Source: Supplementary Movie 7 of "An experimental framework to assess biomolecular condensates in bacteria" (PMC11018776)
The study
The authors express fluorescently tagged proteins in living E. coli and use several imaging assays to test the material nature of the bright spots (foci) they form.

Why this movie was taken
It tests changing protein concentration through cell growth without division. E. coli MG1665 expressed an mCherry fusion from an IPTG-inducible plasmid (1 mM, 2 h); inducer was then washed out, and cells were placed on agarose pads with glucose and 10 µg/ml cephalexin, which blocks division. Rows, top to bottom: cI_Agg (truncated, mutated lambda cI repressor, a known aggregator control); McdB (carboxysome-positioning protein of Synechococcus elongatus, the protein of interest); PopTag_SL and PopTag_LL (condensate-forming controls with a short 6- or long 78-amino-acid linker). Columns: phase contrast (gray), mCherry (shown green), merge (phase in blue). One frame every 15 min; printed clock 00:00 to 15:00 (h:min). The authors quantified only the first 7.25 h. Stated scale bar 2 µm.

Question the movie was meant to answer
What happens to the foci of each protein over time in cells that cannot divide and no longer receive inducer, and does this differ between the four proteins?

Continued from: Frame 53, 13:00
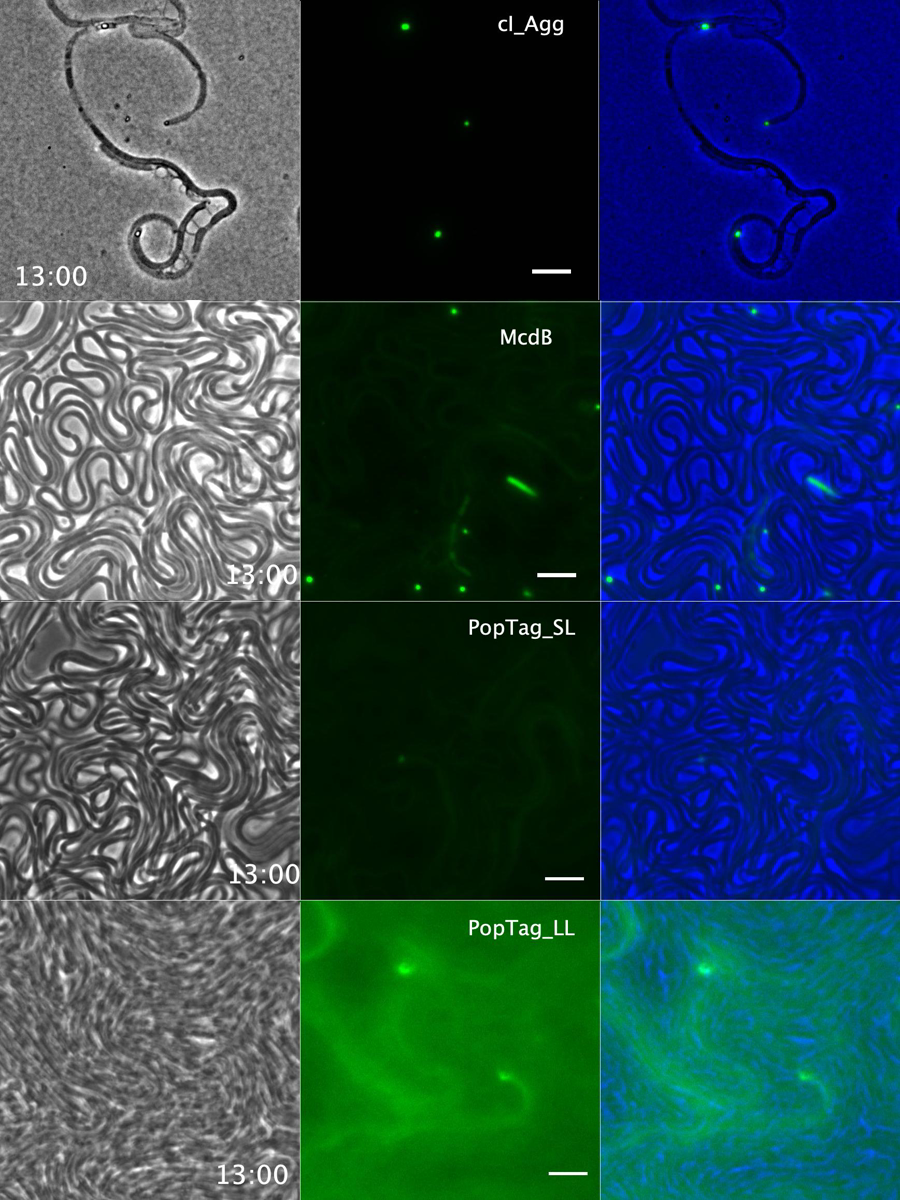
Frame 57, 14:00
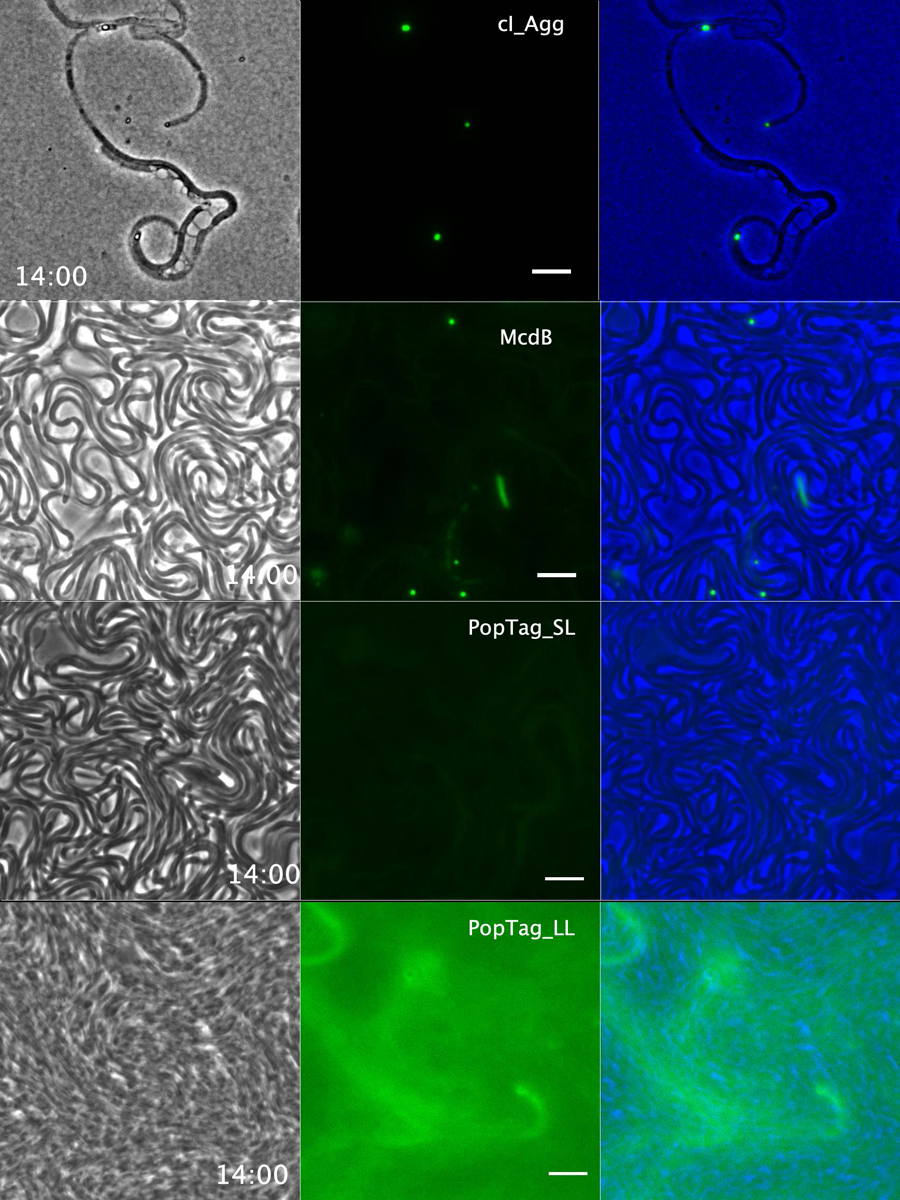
The last PopTag_SL focus is barely detectable at 13:45 and gone by 14:00, leaving only faint cytoplasm. This completes the slow loss expected of a reversible condensate, although bleaching or defocus could contribute. cI_Agg foci are unchanged in filaments that no longer elongate, so their persistence now adds little.

The upper PopTag_LL spot loses its compact core by 13:30, becoming a tiny ring in a broad halo, as the kink spot did before it vanished. The halo is wider than a cell and stays put, whereas protein escaping a lysed cell should disperse rapidly. The nearby polar tip stays fairly sharp, so the change is local; a filament tilting or moving out of plane explains it better than a dissolving condensate. The late focus's tip persists, blending slightly more into its streak.

McdB filaments coil around the short bright cell and turn it. That cell dims without elongating, along with the surrounding haze, so tilt, focus or display scaling contribute more than dilution. Four sharp McdB foci persist, at the upper edge and in the lower bundle, while the junction focus leaves the field soon after 13:00. Those at the left edge blur by 14:00, probably through displacement or defocus.

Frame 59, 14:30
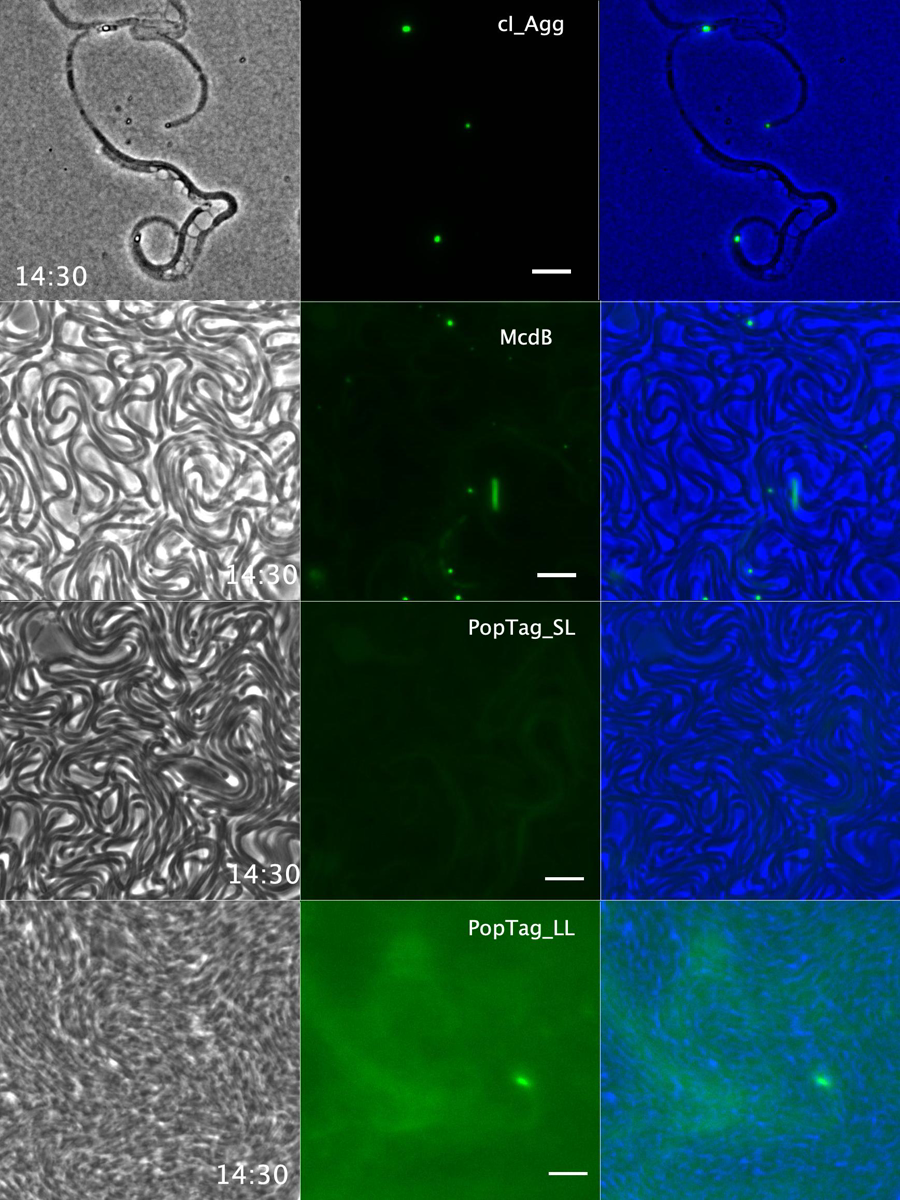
The late PopTag_LL condensate may be gathering its protein back. Its diffuse, hooked streak shortens by 14:15 and is nearly gone by 14:30, leaving one compact, slightly elongated bright spot where the polar tip was. Recondensation would do this, showing that the protein can still move between phases, but half an hour of growth should lower its concentration. At least as likely, the filament has tilted out of plane, leaving only its pole sharp. An arc at the field's edge vanishes and the wider haze dims over the same interval, so a focal or display change contributes. The upper spot's tiny ring is also lost.

Several faint, sharp McdB specks appear together, including one that strengthens beside the short cell. They may be old foci returning to focus, or small condensates forming anew, as seemed to happen in the long filament at 07:45. Filaments keep turning the short cell, which no longer dims.

PopTag_SL cytoplasm is slightly clearer in several filaments, yet no focus returns, which favours dissolution over defocus. cI_Agg is unchanged.

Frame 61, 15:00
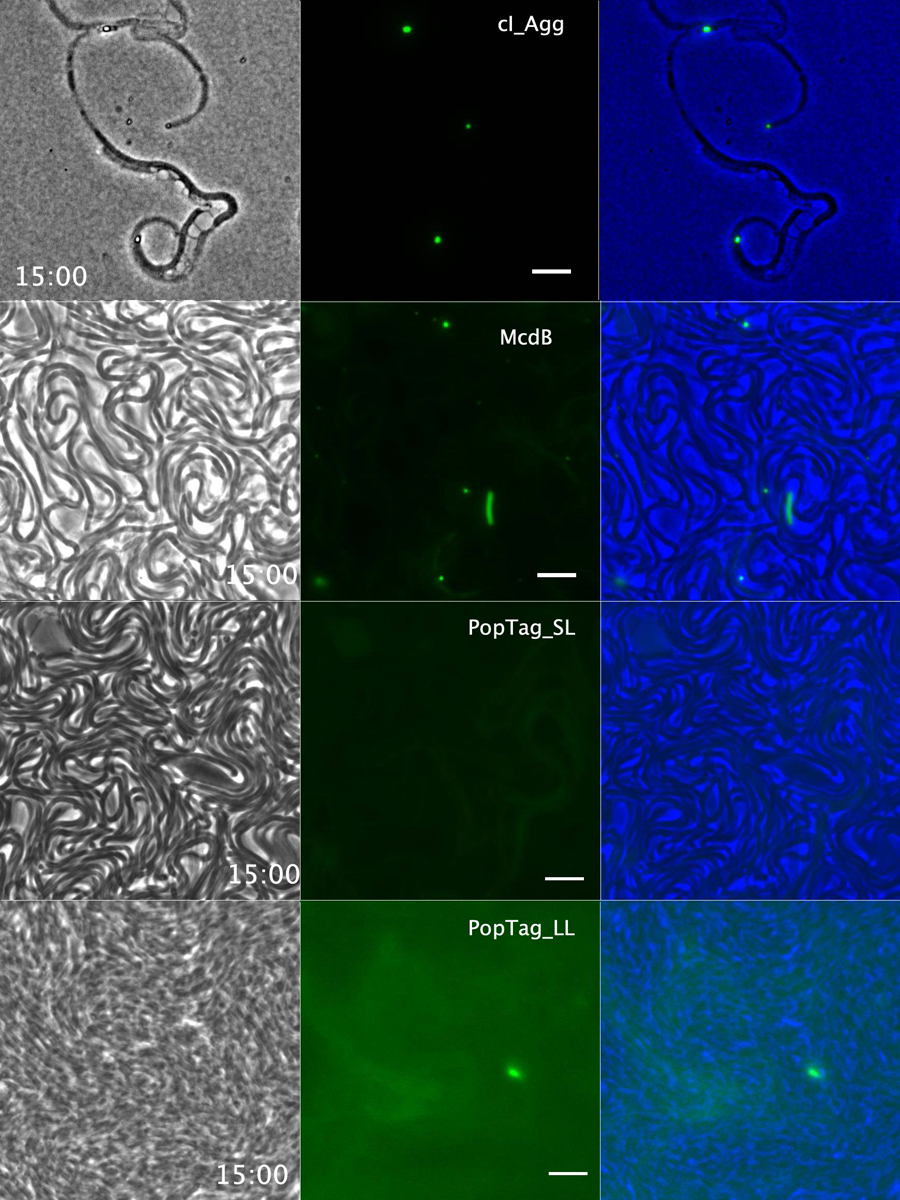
The four proteins end the movie in different states. cI_Agg foci remain compact, even beside drained cytoplasm, as expected for aggregates that release little protein; their fluorescence has stayed nearly level since 04:00. PopTag_SL foci do not return and its cytoplasm is barely visible, consistent with slow dissolution plus some bleaching. McdB lies between them: many foci shrank or vanished, yet one lower-bundle focus, one at the upper edge and the recent one beside the short cell remain, probably because starting protein and growth varied between cells. The two foci at the lower edge leave with the shifting filaments, so their loss is not dissolution. Neighbouring filaments now visibly bow the short McdB cell, which has regained brightness since 14:00, so its earlier dimming was not protein loss.

PopTag_LL dissolved first, within about 75 minutes, but its late spot stays compact and sharp while the upper halo nearly disappears and the haze dims. No streak returns, so local recondensation remains possible, as does a tilted filament; layered crowding prevents a choice. The clearest contrast therefore comes from the early hours, before crowding, focus drift and lysis complicated dilution.

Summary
Cephalexin lets E. coli grow as filaments while a largely fixed pool of mCherry fusion thins out, so foci that exchange molecules with the cytoplasm should dissolve and stable aggregates should not. At 00:00, cI_Agg sat almost wholly in compact polar foci. McdB foci coexisted with a visible soluble pool, PopTag_SL foci with a faint one, and PopTag_LL formed foci only in its brightest cell. That cell's foci dissolved by about 01:15, leaving its cytoplasm bright. McdB foci then shrank or disappeared unevenly; one filament lost its last focus by 07:15 and formed new ones at 07:45. Strong PopTag_SL foci lasted for hours, the last fading between 11:30 and 14:00. cI_Agg foci stayed compact to 15:00, although their filaments lysed from 08:15, as a bulged PopTag_SL cell did by 07:30. Elsewhere, constrained growth buckled, coiled and packed the filaments. A compact PopTag_LL spot appeared at 08:00, seemed to release protein into a streak, and was compact again at 14:30.

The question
Partly answered. The four proteins do differ: cI_Agg foci persist, even in drained cells; PopTag_LL foci dissolve within about 75 minutes; PopTag_SL foci dissolve late; and McdB foci decline unevenly, a few being present at 15:00. The frames from 00:00 to 01:15 show PopTag_LL redistribution best; 00:00 to 07:00 show the other contrasts. In the companion movie with division allowed (Supplementary Movie 6), the order is similar by 07:00. McdB therefore behaves as a reversible condensate more than like cI_Agg. Growth dilution is not isolated as the cause: PopTag_LL dissolved while its mean signal was not falling, one McdB cell lost its focus without growing, and McdB foci also re-formed. Focus drift, display scaling, residual synthesis and leaky division interfere, few cells are followed, and crowding limits later frames.

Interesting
First, McdB moves both ways between phases. One short cell barely elongates, yet between 06:00 and 07:30 its focus drains while its cytoplasm brightens. A long filament turns evenly diffuse, then shows five foci at 07:45 and about two at 08:00. PopTag_LL spots also appear at 08:00, so a shared change in temperature, nutrients or pH is possible; confidence is low, because filaments may have tilted. Z-stacks with pH and growth sensors would test this.

Second, the cI_Agg filaments lyse from 08:15, while most other filaments keep growing. Aggregate burden could sensitise cells to cephalexin, but a PopTag_SL cell also bulged and lysed, and wild-type E. coli does the same under cephalexin (PMC7082316), so I have low confidence. Compare propidium iodide uptake across many cells against mCherry alone and a soluble cI control, at matched expression and cephalexin dose.

Third, compact PopTag_LL spots appear late in crowded filaments. Two end as hollow rings, which favours upright filaments; the one seen from 08:00 may be a true condensate. Confocal z-stacks, FRAP and single-filament microfluidic channels, with and without compression, would separate these.

